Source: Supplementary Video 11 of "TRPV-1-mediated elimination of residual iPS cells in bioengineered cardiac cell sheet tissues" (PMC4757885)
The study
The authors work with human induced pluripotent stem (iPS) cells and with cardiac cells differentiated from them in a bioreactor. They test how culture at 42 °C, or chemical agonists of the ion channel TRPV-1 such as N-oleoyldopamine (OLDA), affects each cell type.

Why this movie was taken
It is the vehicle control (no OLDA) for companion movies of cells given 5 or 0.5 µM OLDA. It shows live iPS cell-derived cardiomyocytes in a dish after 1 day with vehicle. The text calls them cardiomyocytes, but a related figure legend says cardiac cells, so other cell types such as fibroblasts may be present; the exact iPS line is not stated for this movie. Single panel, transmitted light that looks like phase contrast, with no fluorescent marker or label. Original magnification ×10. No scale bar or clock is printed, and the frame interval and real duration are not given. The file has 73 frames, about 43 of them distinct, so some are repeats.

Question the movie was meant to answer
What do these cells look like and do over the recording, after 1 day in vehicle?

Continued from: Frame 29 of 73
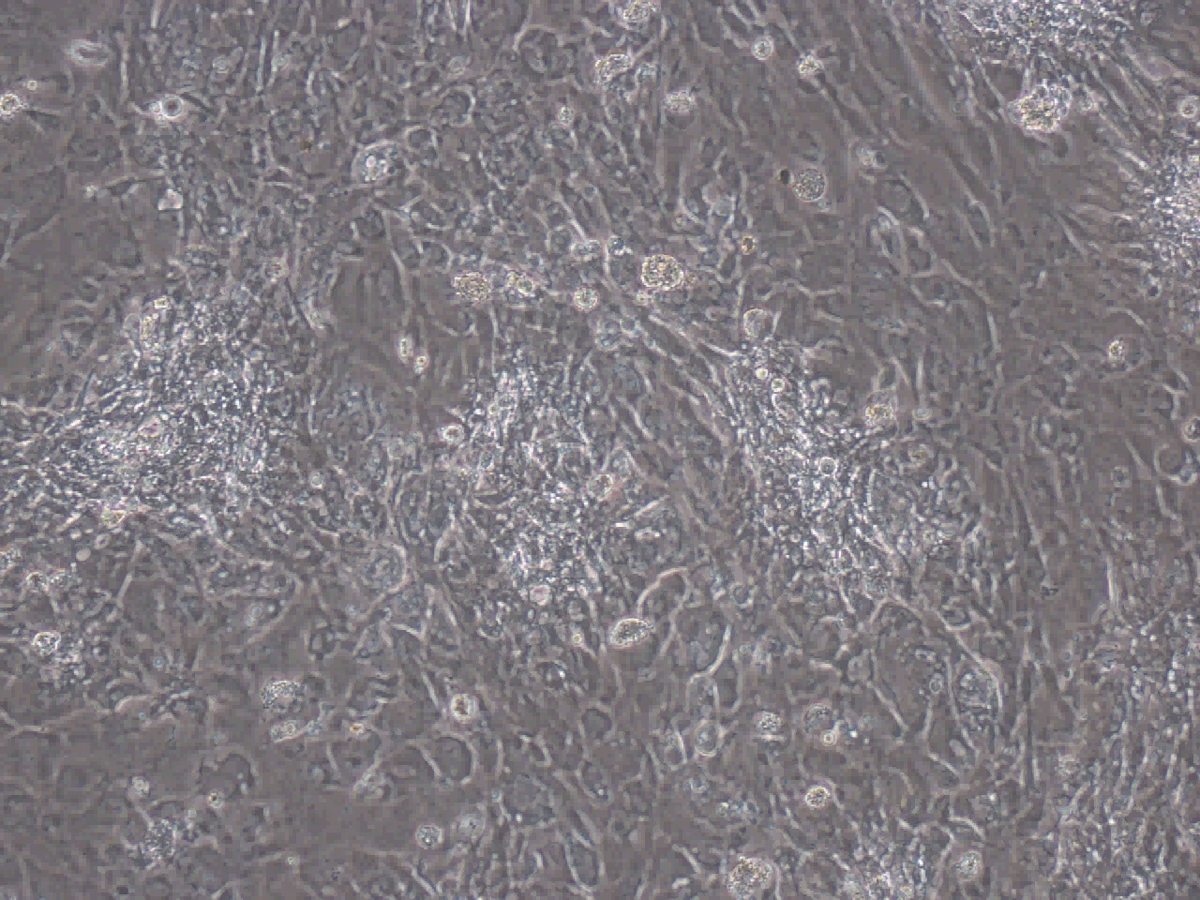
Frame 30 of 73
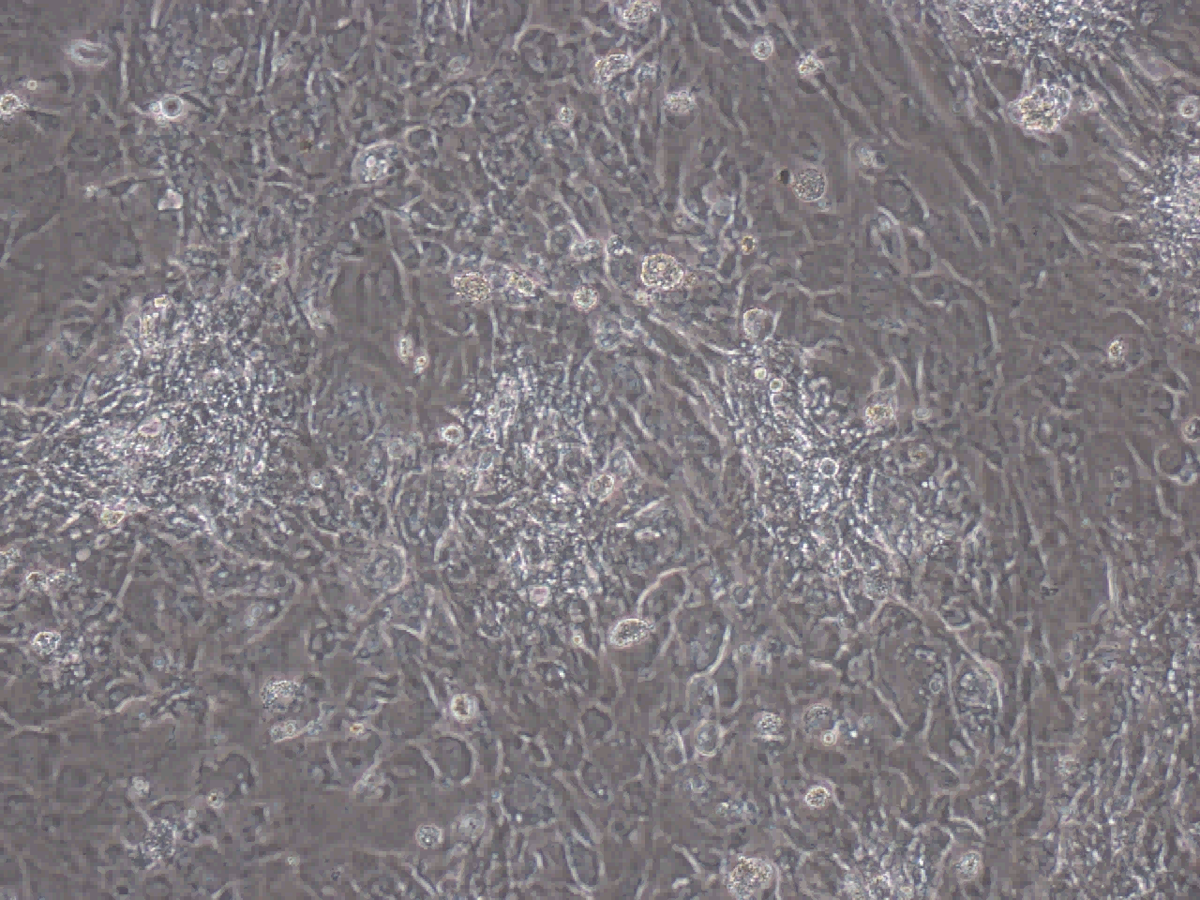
The cardiac sheet starts to relax here, but not everywhere at once. The left patch and the two central patches have given up about a third of their shortening. On the right-hand central patch, the paired bodies edge back toward the aligned tract and the ring-shaped body begins to sink away from them and regains a sharper rim, while still sliding a little further from the tract. On the other central patch, the bodies near the tract and at the far edge move outward. The patches at the upper right, right and lower margins are still almost fully shortened.

This repeats the late relaxation of the outer patches in the first beat. Later activation by a spreading impulse would explain both, and so would slower calcium removal or recoil at the edges. In another human iPS cardiomyocyte sheet, relaxation also began near the centre and moved outward, which its authors linked to faster calcium reuptake there (PMC7511828). Flat cells stay in place, so drift does not explain the change.

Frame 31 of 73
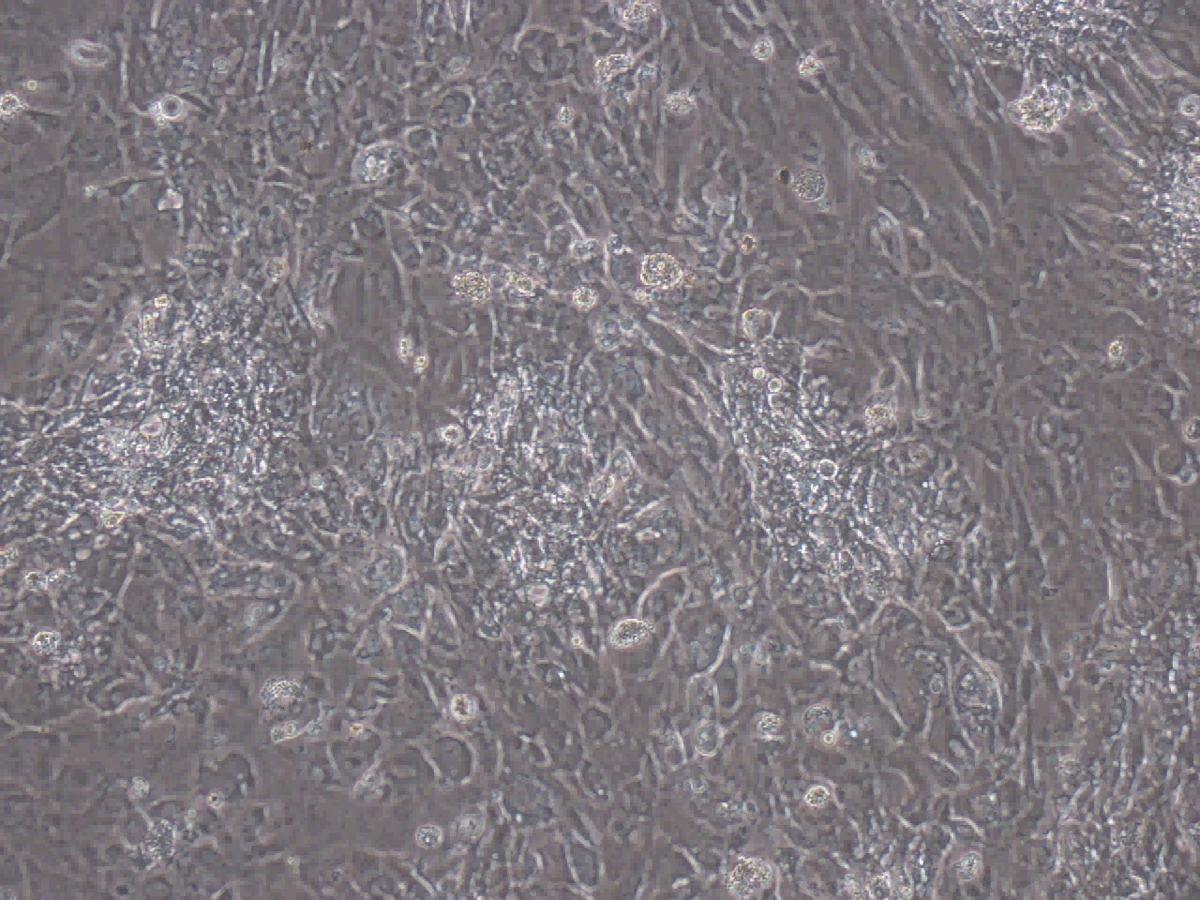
The cardiac sheet makes most of its relaxation in this step. In the left patch and both central patches only about a fifth of the shortening remains. On the right-hand central patch, the paired bodies move clearly back toward the aligned tract and the ring-shaped body sinks away from them, reopening the gap that closed at the contraction. On the other central patch, the body near the tract moves back toward it and the bodies at the far and lower edges move outward. The patches at the upper right and lower margins are now relaxing too, but still hold about half of their shortening.

Spreading the return over at least two steps, after shortening appeared in one, fits fast activation followed by slower calcium removal and elastic recoil. The body near the tract also loses contrast, perhaps because it settles as the tissue thins. Finer texture changes appear even in still, flat cells, so image compression explains those.

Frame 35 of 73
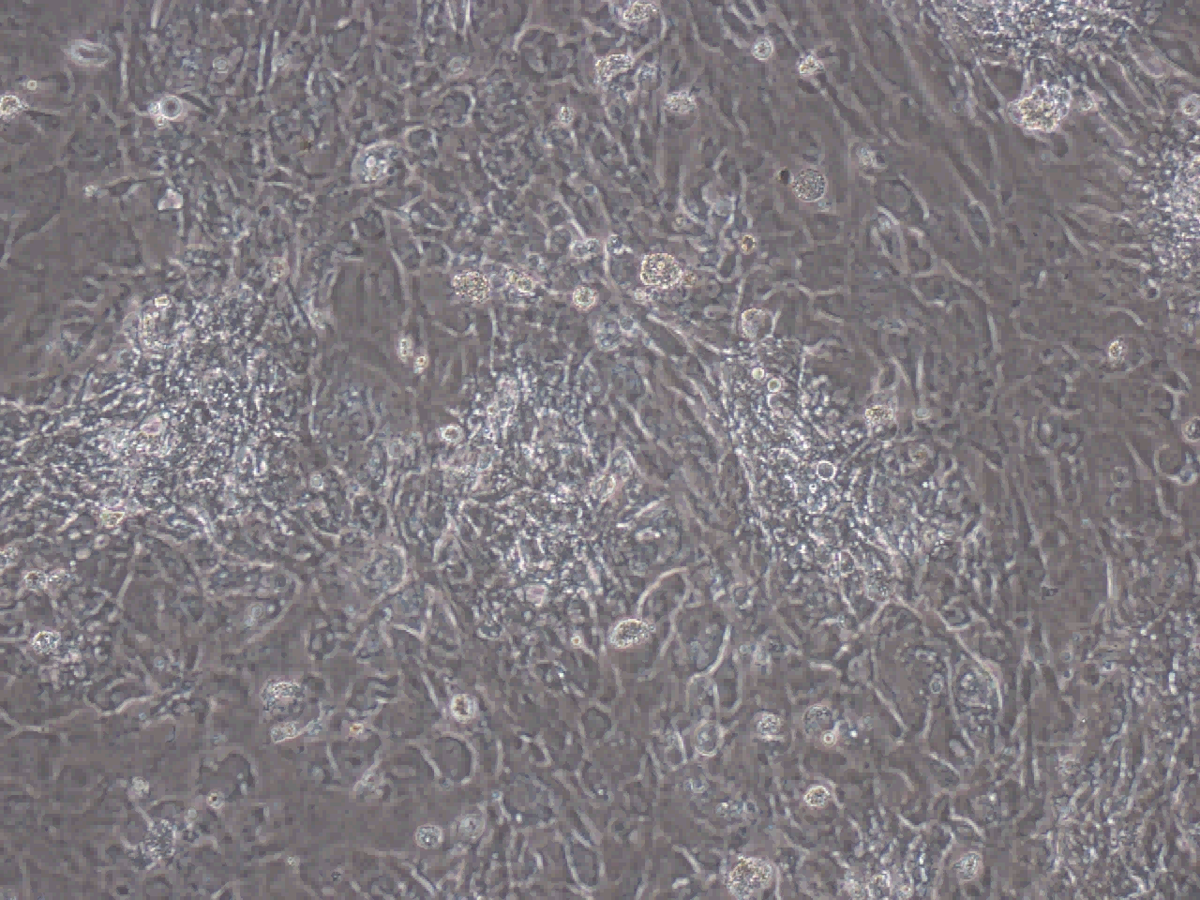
The cardiac sheet completes its relaxation in the first step of this interval and then rests. On the right-hand central patch, the ring-shaped body eases back toward the aligned tract and the paired bodies cover the last of their return, and the bodies on the other central patch settle outward as well. The patches at the upper right and lower margins, which still held about half of their shortening, lengthen most. After that nothing in the sheet moves. The ring travelled further in this last step than the paired bodies above it, as it did in the first beat, so the lower tissue recovers later. Viscoelastic recoil, uneven calcium removal or later activation could each cause that.

The granular body at the far left margin keeps creeping in one direction while its neighbours stay still, during the beat and the pause alike. Its movement is therefore independent of the beat.

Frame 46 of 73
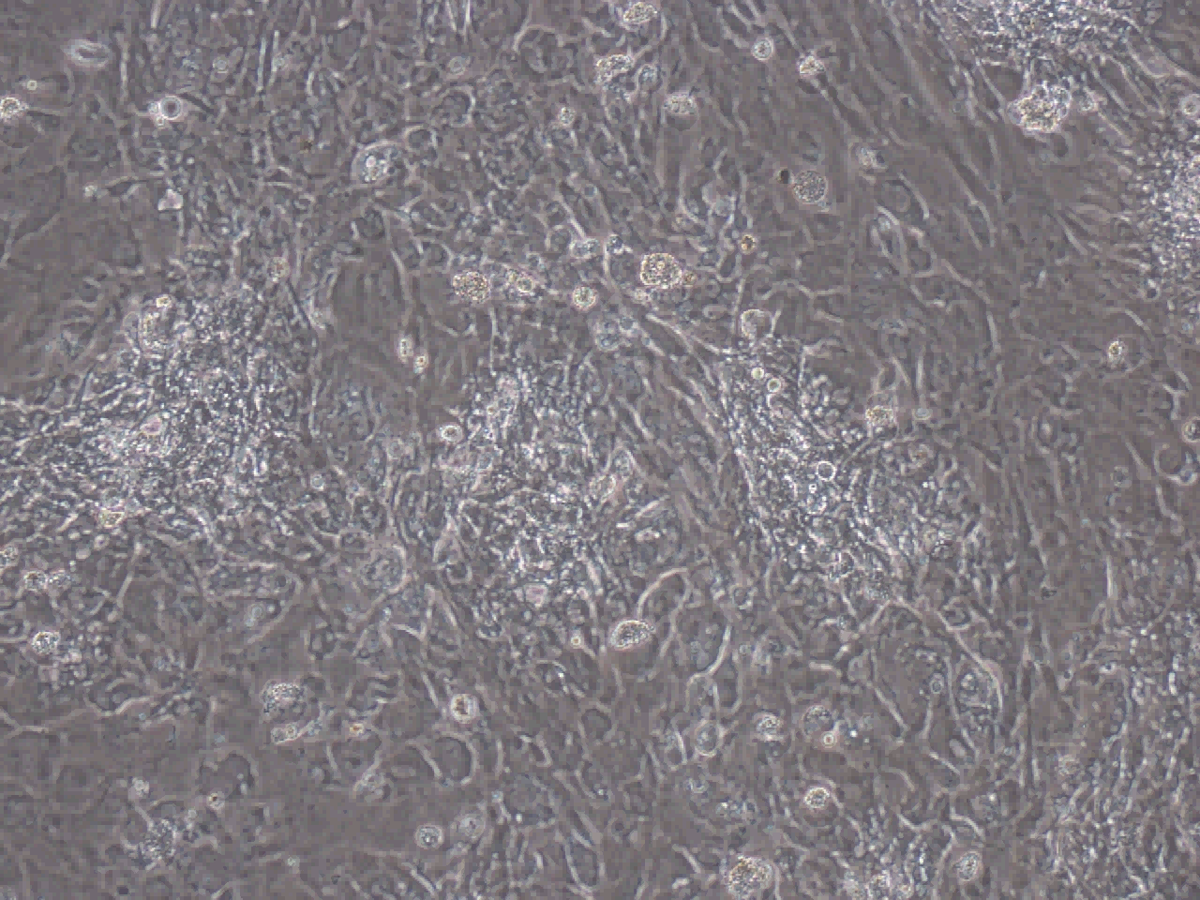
The cardiac sheet stays at rest through this interval, relaxed between beats. On the right-hand central patch the paired bodies and the ring-shaped body keep the spacing they reached as relaxation ended, and the other dense patches hold still too. A similar quiet stretch came before the contraction at frame 29, so the tissue alternates brief beats with longer pauses. In cardiomyocytes generally, calcium stays low during such a pause while pacemaking cells drift slowly back toward threshold.

At the far left margin, the granular body creeps on past its fixed neighbours, by about a tenth of its width in this interval, and changes shape as it goes. The pace is close to that of the earlier pause, which suggests that successive frames are fairly evenly spaced in time and that the pauses are real. The small round body beside it stays where it was.

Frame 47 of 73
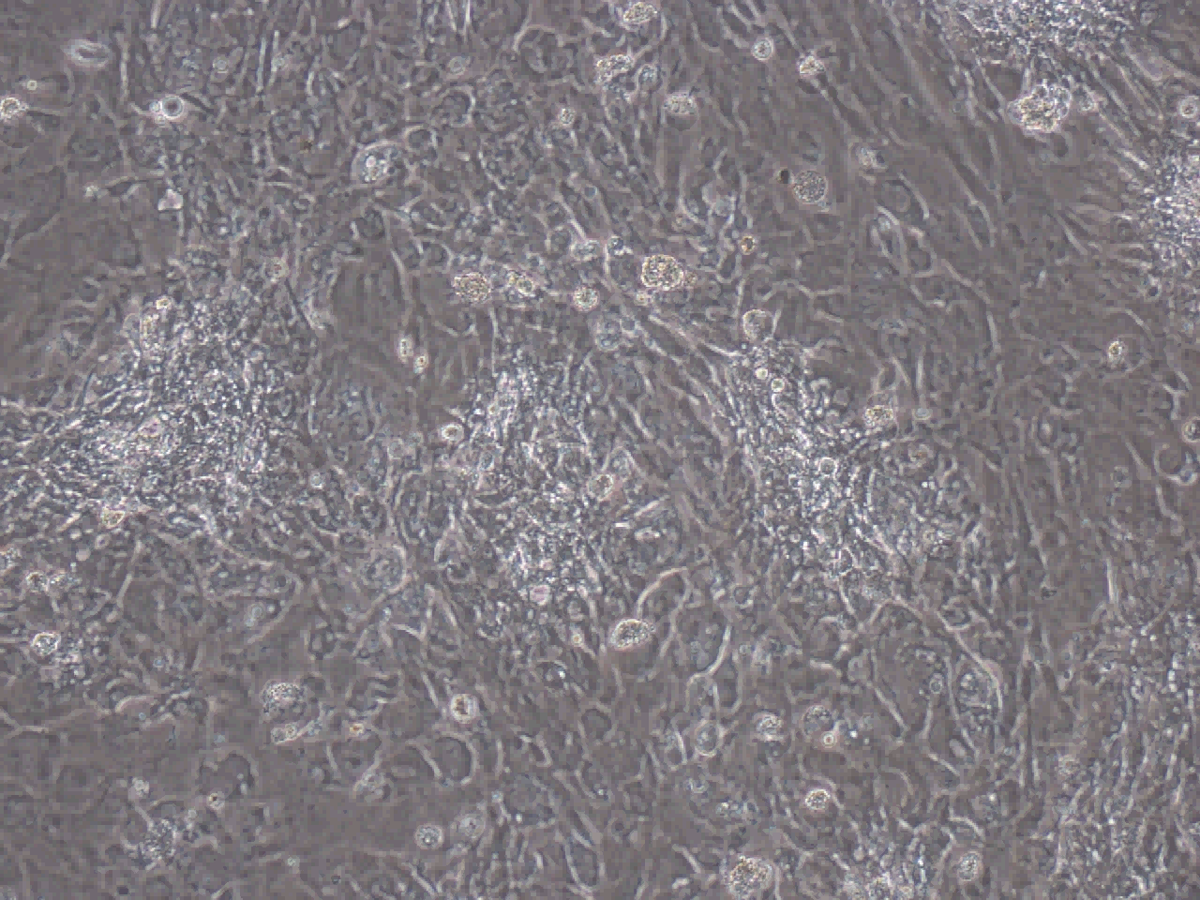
The cardiac sheet contracts again after the long pause, in the same pattern as at frame 29. On the right-hand central patch, the paired bodies move away from the aligned tract while the ring-shaped body rises toward them and blurs, closing the gap that relaxation had reopened. On the other central patch, the embedded body near the tract moves inward and sharpens, and bodies at the far and lower edges shift inward too. The left patch and the patches at the upper right, right and lower margins shorten in the same step, while flat cells between them stay still.

This repeat strengthens the reading of spontaneous, recoverable beating in vehicle. Contractions at frames 10, 29 and 47 fall 18 to 19 frames apart, which suggests a steady pacemaker, although the frame interval is unknown and gives no rate. The matching directions and distances suggest that the same cells and attachments shape each beat. The granular body at the far left margin only continues its slow creep.

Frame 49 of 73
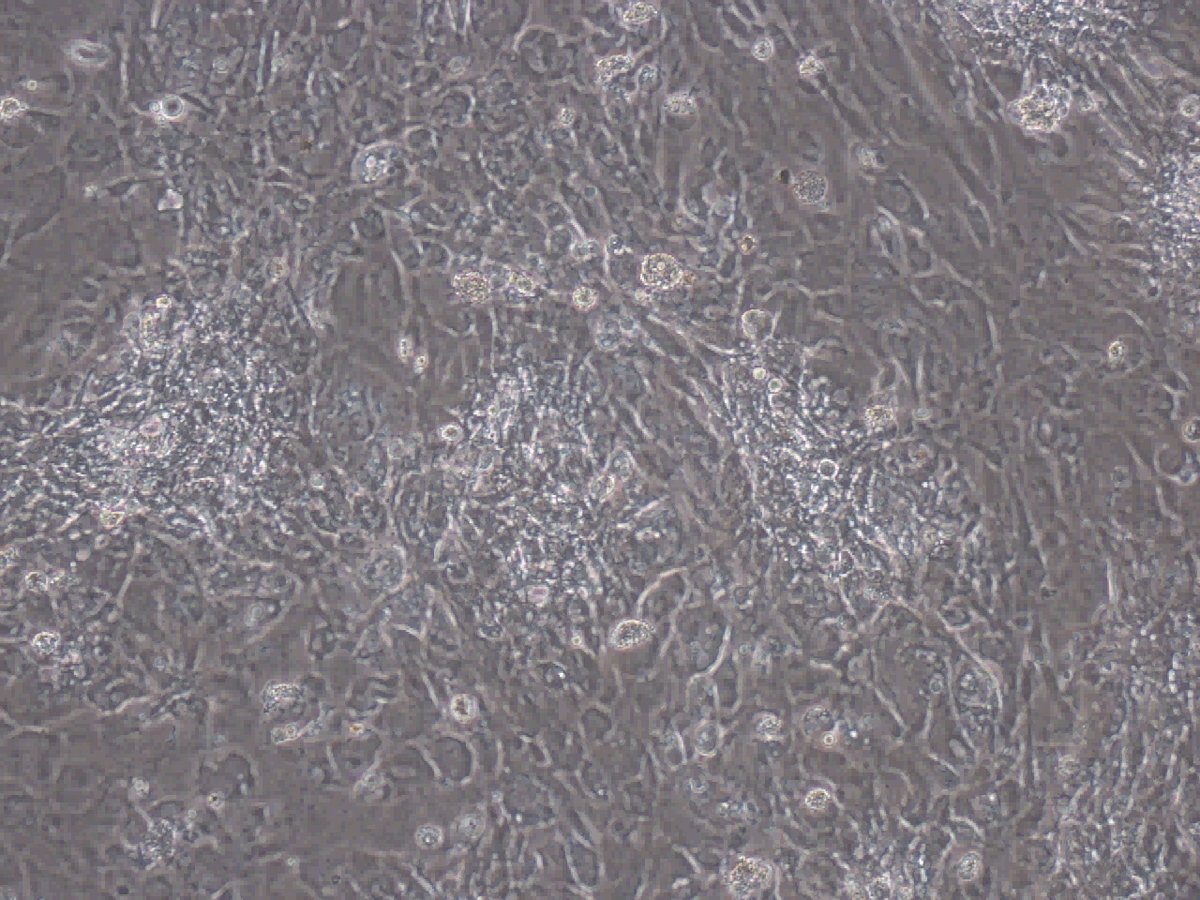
The cardiac sheet relaxes from the contraction at frame 47, slowly in the first step and faster in the second. By this frame the left patch and both central patches keep about two fifths of their shortening. On the right-hand patch, the ring-shaped body regains a sharper rim in the first step, and the paired bodies then move back toward the aligned tract, most clearly in the second. On the other central patch, the embedded body near the tract moves back toward it and loses contrast, while the bodies at the far and lower edges shift outward. The patches at the upper right and lower margins again lag, still holding more than two thirds of theirs. Flat cells stay in place, so this is not drift of the dish.

The directions and the lag repeat those of frames 30 and 31. A repeated return suggests that the cells can still clear calcium and recoil between beats after a day in vehicle, rather than staying contracted as calcium-overloaded cells might. Clearance itself is inferred, since nothing here reports calcium.

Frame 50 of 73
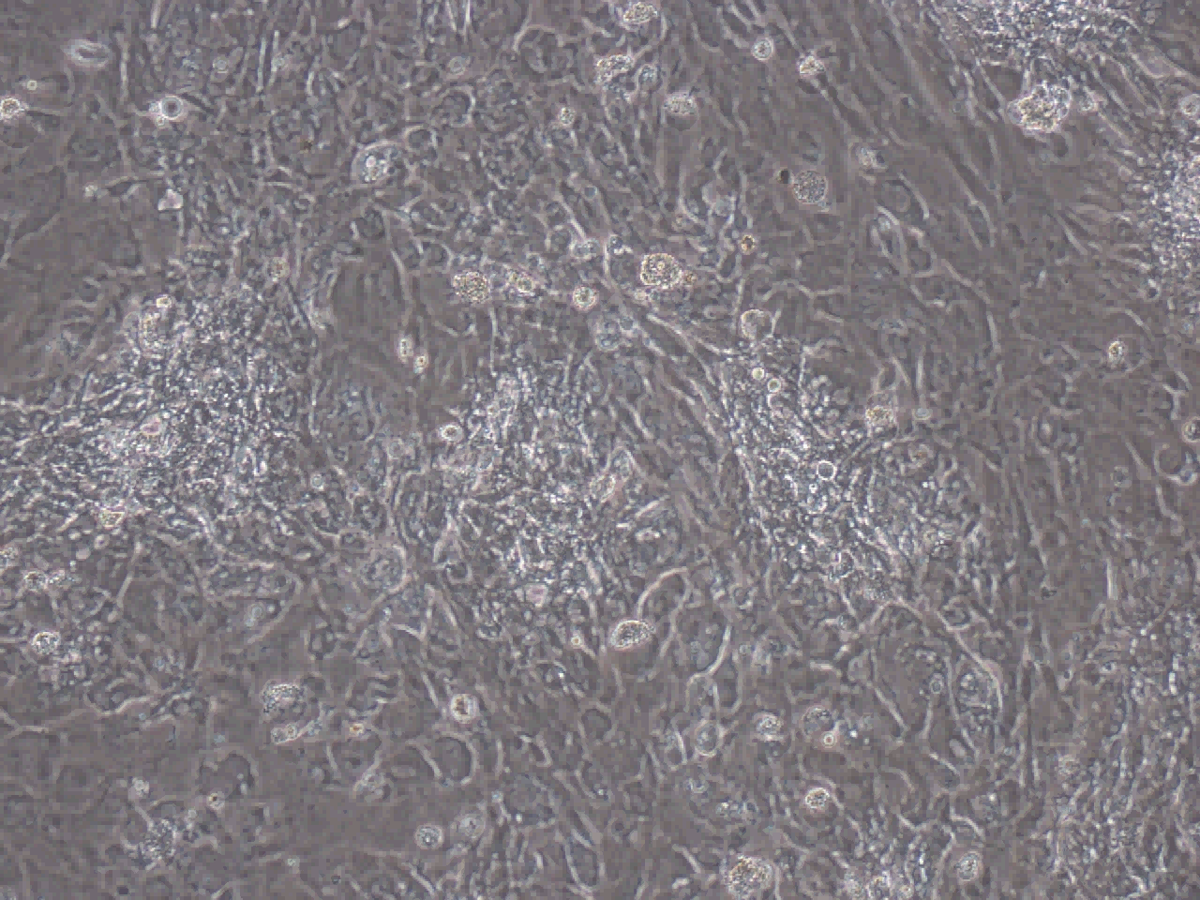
The cardiac sheet completes its relaxation in this step, in every dense patch. On the right-hand central patch, the ring-shaped body eases toward the aligned tract and settles away from the paired bodies, which themselves make the last part of their return. On the other central patch, the embedded body near the tract and the lower-edge body move back outward. The patches at the upper right and lower margins recover most, since they had kept most of their shortening. Only about a tenth of the shortening is left anywhere.

The ring again has further to go than the bodies above it, as around frames 14 and 32, so late recovery of the lower tissue is a repeatable feature of the beat. The same lag in the lower-edge body and in the lower-margin patches means it is not confined to one spot. Local stiffness or attachment, slower calcium removal, or slightly later activation could each cause it.

